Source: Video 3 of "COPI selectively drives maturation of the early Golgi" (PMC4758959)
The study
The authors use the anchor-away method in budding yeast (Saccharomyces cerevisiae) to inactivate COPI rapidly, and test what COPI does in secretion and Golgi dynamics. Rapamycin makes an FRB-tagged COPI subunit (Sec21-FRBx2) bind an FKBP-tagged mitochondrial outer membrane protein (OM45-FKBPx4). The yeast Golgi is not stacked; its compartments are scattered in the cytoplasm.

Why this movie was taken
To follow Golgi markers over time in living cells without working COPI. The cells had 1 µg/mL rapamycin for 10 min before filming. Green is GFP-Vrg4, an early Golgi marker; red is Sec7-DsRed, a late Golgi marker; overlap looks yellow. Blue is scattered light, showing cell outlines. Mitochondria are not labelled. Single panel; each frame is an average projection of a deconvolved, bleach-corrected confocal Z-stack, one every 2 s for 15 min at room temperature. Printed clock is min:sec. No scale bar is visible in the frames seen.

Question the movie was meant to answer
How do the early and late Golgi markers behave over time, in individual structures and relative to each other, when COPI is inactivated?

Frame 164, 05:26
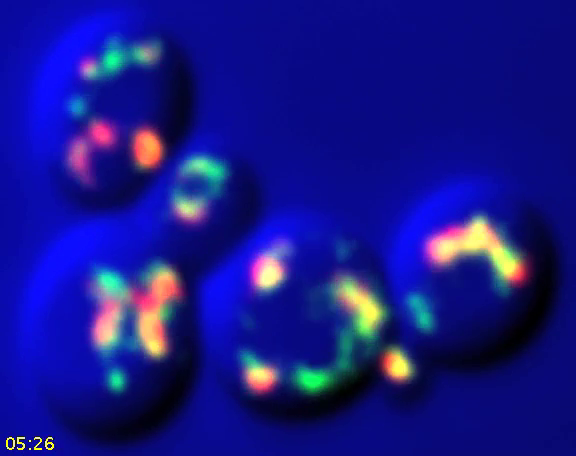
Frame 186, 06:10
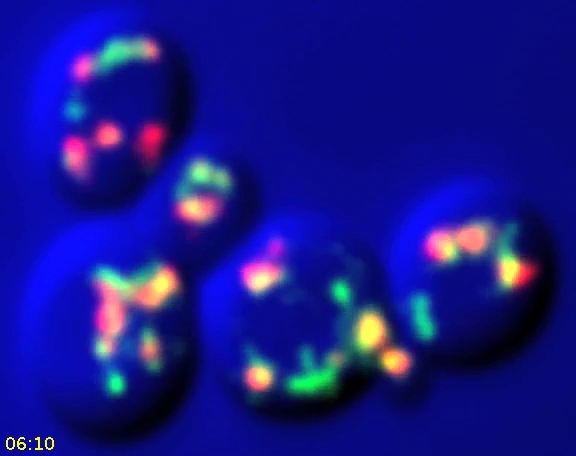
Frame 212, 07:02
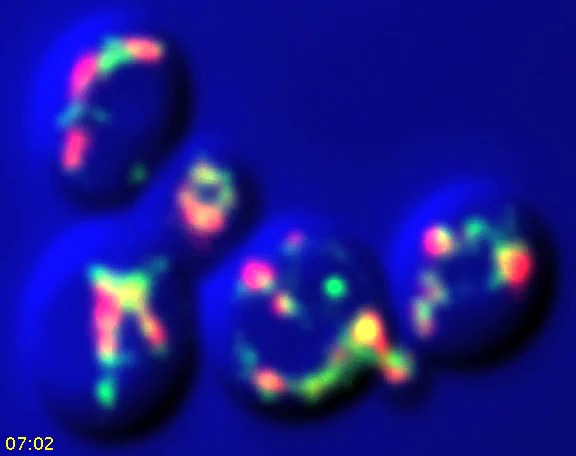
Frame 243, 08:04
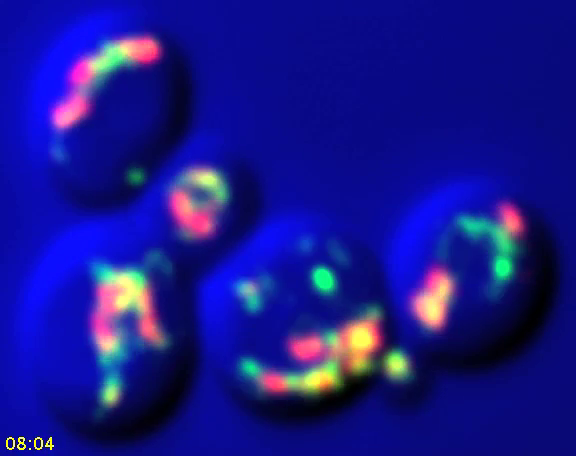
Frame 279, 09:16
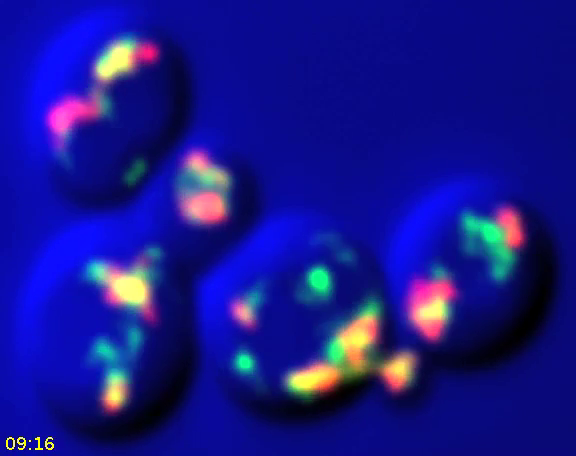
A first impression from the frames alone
Sec7 zone moves from one end of a persistent Vrg4 scaffold to the other. Seen: the bud's Vrg4 forms an arc or ring around a dark centre from about 04:42, at first with almost no Sec7. From 05:26 Sec7 builds at the end facing the lower-left cell and dominates there until about 09:24. By 09:50-09:54 that end has lost most of its Sec7, while the opposite end is Sec7-rich. By 11:32 Sec7 remains only as a spot at the far end, is nearly absent at 11:48, then returns at a third position by 12:48. Vrg4 persists throughout. Inference: this may be successive local rounds of Sec7 recruitment at different sites of one retained early network, with a refractory period where Sec7 has just left, as expected for a locally excitable Arf-GEF system. Rotation of the organelle, or several clustered cisternae maturing in turn, could also explain it.

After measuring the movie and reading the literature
Two ends of one Golgi structure pulse separately
In one round, in one of three yeast Golgi structures measured without working COPI coat, a late Golgi protein gathered at one end and then, while still there, at the other end, as two overlapping pulses rather than one travelling patch.

What cannot be tested comes first. This projected movie cannot show whether the structure is one membrane or several, and it offers no fair test of a refractory period. The finding is one round in one structure; two other COPI-anchored structures do not show it.

When COPI is tethered away, yeast Golgi structures keep the early marker Vrg4 while the late marker Sec7 comes and goes. The bud structure flagged here is the paper's own Golgi Structure 1, isolated in Video 4 and plotted as totals in Figure 9A. The paper reports both Sec7 rounds and the gap. In the text and figures I read, it does not say where on the structure each round occurs.

At frame 142 the ring carries Vrg4 and almost no Sec7. Sec7 begins at the neck-facing end near frame 152 and is strongest there until about frame 285. The opposite end does not inherit a travelling patch. It fills while the first end is bright, reaching half-maximum at frame 206-253 depending on how the structure is divided, then outlasts it: the ends fall to half near frames 294 and 345, about 100 seconds apart. Foci at both ends are detected in most frames. The published seven-minute return thus contains two overlapping local pulses. In-plane rotation is unlikely: Vrg4 shifts by at most 10 degrees at frames 283-307, whereas imposed half-turns are recovered.

Vrg4 thins at each end around the time that end has been Sec7-rich, as neighbouring units maturing out of step would give. That is inference. Several measurements pull the other way: the two markers remain positively correlated, both halves fell within seconds in the first round, and Structure 2 gained and lost Sec7 evenly. These suggest that ends are often coupled.

At the end, Sec7 nearly vanishes at frame 353 and reappears about 20 pixels from the last upper spot while the structure collapses. This agrees with the first reader's third position, but one event during a shape change cannot establish refractoriness.

Partial segregation is already reported for hybrid structures (Figure 7), and segregated zones within continuous cisternae are known. The COPI-depletion study in PMC5047698 saw fixed segregation without repeated loss and gain. What is left as new is small: out-of-step ends, seen once.

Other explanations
1. Independently timed Sec7 zones in one continuous membrane (close to the reader's excitable view): about 0.2. For: ring-like Vrg4, a third build-up about 20 px from the last upper spot, and segregated zones in continuous cisternae shown by CLEM elsewhere. Against: continuity unresolved; synchronous gain and loss in Structure 2. The refractory part is untested.
2. Body rotation as the cause of the hand-off: about 0.05. Against: Vrg4 angular shift is -10 to 0 degrees at f283-307, while a 180-degree rotation imposed on the same frames is recovered as 170-180, so the test could have seen one; Sec7 jumps about 170 degrees. A 180-degree turn out of the image plane is not tested. Movement is likely in the later collapse.
3. Separate cisternae swapping places, or one entering from another Z level: about 0.12. No swap is seen in the frames viewed, but the projection hides Z.
4. Bleaching, drift, saturation or the authors' erasure: about 0.03. The sequence is in unedited Video 3.

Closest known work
Nearest: PMC4758959 (source; opened in passages): same structure, same Sec7 cycling, same retained Vrg4, partial segregation noted. Left as new: only that, in one round, the ends were out of step.
PMC5047698 (opened in passages): later markers start as small puncta on early cisternae and zones stay segregated; in COPI-depleted cells the segregation is fixed and repeated loss and gain was not seen, which differs from this movie.
PMC6504898 (opened in passages): segregated zones within continuous cisternae, mixing and segregating; no alternating Sec7 ends in the passages read.
PMC12458367 (opened in passages): partial COPI inactivation lengthens Vrg4 residence (94 to 140 s), not Kex2; kinetics only.
PMC4764562 and PMC10690275 (not opened; a check listing): Sec7 regulation, background only.

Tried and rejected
Travelling zone: rejected, both ends are occupied together. In-plane rotation: unlikely, with a test that recovers imposed turns. Refractory zone: untested; my earlier statement that the third build-up simply continues the last spot is withdrawn, because a check shows a near-loss and a jump of about 20 px. Kex2 alternating ends in Video 9: suggested by eye, not supported by axis tracking. Strict Vrg4/Sec7 exclusion: rejected. Generality: 0 of 2 other structures. Scripts in checks failed on an import and on syntax.

